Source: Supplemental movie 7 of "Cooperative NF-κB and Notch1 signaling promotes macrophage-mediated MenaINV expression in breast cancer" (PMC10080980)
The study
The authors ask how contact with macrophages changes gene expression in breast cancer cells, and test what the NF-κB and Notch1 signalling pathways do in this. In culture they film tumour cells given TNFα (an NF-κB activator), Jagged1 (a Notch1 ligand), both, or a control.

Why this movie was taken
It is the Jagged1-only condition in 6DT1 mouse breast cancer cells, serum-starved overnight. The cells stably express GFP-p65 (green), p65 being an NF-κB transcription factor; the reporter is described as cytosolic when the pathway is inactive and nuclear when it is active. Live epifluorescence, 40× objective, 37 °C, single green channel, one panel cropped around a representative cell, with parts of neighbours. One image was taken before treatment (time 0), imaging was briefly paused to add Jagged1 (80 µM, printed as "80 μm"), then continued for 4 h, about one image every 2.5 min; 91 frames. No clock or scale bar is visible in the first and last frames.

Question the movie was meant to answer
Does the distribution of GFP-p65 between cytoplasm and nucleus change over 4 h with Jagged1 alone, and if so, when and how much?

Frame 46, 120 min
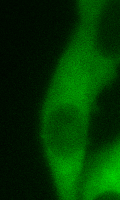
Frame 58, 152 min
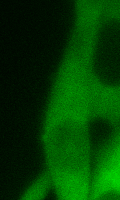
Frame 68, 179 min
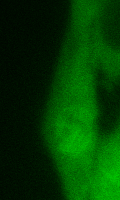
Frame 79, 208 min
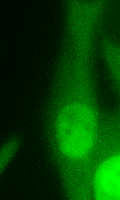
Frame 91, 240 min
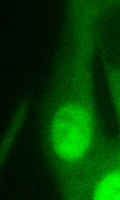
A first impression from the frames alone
P65 enters the nucleus late and strongly under Jagged1 alone. Seen: GFP-p65 is excluded from the central nucleus for over 100 min. It begins to fill at about 112 min, passes its cytoplasm at about 168 min and ends near 2.2 times its cytoplasm, while the cytoplasm dims. The lower neighbour inverts by about 189 min. Known: canonical IKK activation normally brings p65 in within tens of minutes, so the lag does not fit direct receptor-to-IKK signalling. Inference: an intermediate has to be made first, such as a Notch target or a secreted cytokine such as TNFα or IL-1. A contaminant in the ligand, starvation or light stress is also possible, since the movie has no internal control.

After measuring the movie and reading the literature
Late p65 entry after Jagged1, not in every cell
With a Jagged1 peptide, 3 of 5 breast cancer cells in two movies moved the inflammation regulator p65 into the nucleus only after about two hours or more and 2 of 5 did not; the paper already reports the late average rise, and the cause is untested.

No test of cause exists in these movies: there is no Notch inhibitor, scrambled peptide, cytokine block or endotoxin measurement. What follows is what can be seen.

Late p65 entry is real in 2 of 3 cells of this movie. In the central cell the nuclear-to-cytoplasmic ratio stays at 0.31 for 40 frames, turns up at 112-120 min, pauses near 0.7, passes 1 at 171 min and ends at 2.17, while the cytoplasm dims. Protein has moved; blur, bleaching or gain would not do this. The lower neighbour crosses somewhere in frames 65-69, although it is cropped and one measurement was noisy. A third cell at upper right, missed in the first reading, stays excluded throughout (0.23-0.41).

In the MDA-MB-231 Jagged1 movie 1 of 2 cells fills late, reaching 1.0-1.2; its partner does not. Overall 3 of 5 Jagged1 cells respond. Neither of 2 vehicle cells inverts, although the 6DT1 one drifts from 0.35 to about 0.5. Both TNF-containing movies show early entry, so the measurement sees the known case.

I tested whether entry is a switch. It is not in the best-measured cell: 10 to 90% takes 38 frames, about 100 min, against 5 frames for the TNF cell. The movie 3 cell looks faster but could not be timed reliably.

The paper already has the main result. Its text calls Jagged1 entry very slow; Fig 2B plots the late mean; Figs 2C-D and S5 show endogenous p65 raised at 4 h; Fig S4A shows this cell nuclear at 240 min. What I did not find there is that some neighbours stay off. That small point is all that remains, on five cells.

The first reader's inference, that an intermediate must be made, is possible but not required. Weak LPS gives delayed RelA entry in some cells without it (PMC4608393). Yet that model is also doubtful here: entry was gradual, and weak TNF in 6DT1 gave small early rises (Fig S3B). Notch is uncertain too. The ligand is an AnaSpec peptide in solution, and an AnaSpec Jagged1 peptide in solution lowered Notch output in another cell type, while Jagged1-Notch1-IKKalpha signalling to p65 is known in MDA-MB-231.

Verdict: observation confirmed, largely in the paper, cause undetermined. The authors' 45-cell traces would settle how many cells respond; scrambled peptide, gamma-secretase inhibitor and an endotoxin test would address why.

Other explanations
(1) Intermediate must be made first (first reader). For: about 2 h lag. Against: not required; weak sustained LPS alone gives delayed onset (PMC4608393). (2) NICD retains p65 (authors). For: Jagged1/Notch1/IKKalpha recruits p65 to a promoter in MDA-MB-231 (PMC6289043). Against: ligand AS-61298 is added in solution; an AnaSpec Jagged1 DSL peptide in solution lowered Hes1 and RBPJ reporter in another cell type (PMC6155067). (3) Weak direct input or contaminant with a threshold. For: low-dose LPS precedent. Against: the best-measured cell takes about 100 min to go from 10 to 90%, not a switch; low TNF doses in 6DT1 gave small EARLY rises, not late ones (Fig S3B); no endotoxin measurement found. (4) Cytokine between touching cells. For: two neighbours cross within a few frames. Against: adjoining third cell stays off, and so does the partner in movie 3; one coincidence. (5) Light, starvation or handling: about 15-20%. For: control movie 5 drift to 0.53. Against: no inversion in it, flat vehicle means. (6) Focus or crop artefact: under 3%.

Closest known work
PMC10080980 (source, opened): same reagent, reporter and late rise, as averages; left over is only that 2 of 5 example cells stay excluded. PMC4608393 (passages opened): single-cell, all-or-none, delayed, variable RelA entry in a fraction of cells under weak LPS; differs in ligand, 3T3 cells, median delay to peak above 80 min, and in being switch-like, which our central cell is not. PMC6289043 (passages opened): Jagged1-Notch1-IKKalpha-NF-kB in MDA-MB-231, no live p65. PMC6155067 (passages opened): AnaSpec Jagged1 DSL peptide in solution inhibits Notch, coated activates; no p65. PMC6587483 (abstract opening only): NICD binds p65. Shin et al. known only through the source's citation; not found.

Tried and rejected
ABRUPT SWITCH, claimed in my first draft: tested by 10-90% rise and dropped. Central cell 38 frames versus 5 for TNF movie 6; movie 3 cell looks fast by eye (about frames 79-87) but the automatic 10% point fell at frame 32 and is unreliable (small ROI); lower neighbour too cropped. 'Minority-to-half' dropped: the count is 3 of 5. 'Stronger than TNF' dropped: one cell each. 'Neighbours switch together' not kept: one pair, and 2 adjoining cells stay off. First tracker drifted; replaced by a check. MDA control first ROI left the nucleus (values to 3.3); redone. Movie 6 late values (0.33 -> 0.52, frames 77-86) may be real or ROI drift; not interpreted. Movie 3's bright rounded cell not scored. Movies have 64-110 frames for a nominal 4 h, so minutes are used only for the main movie.

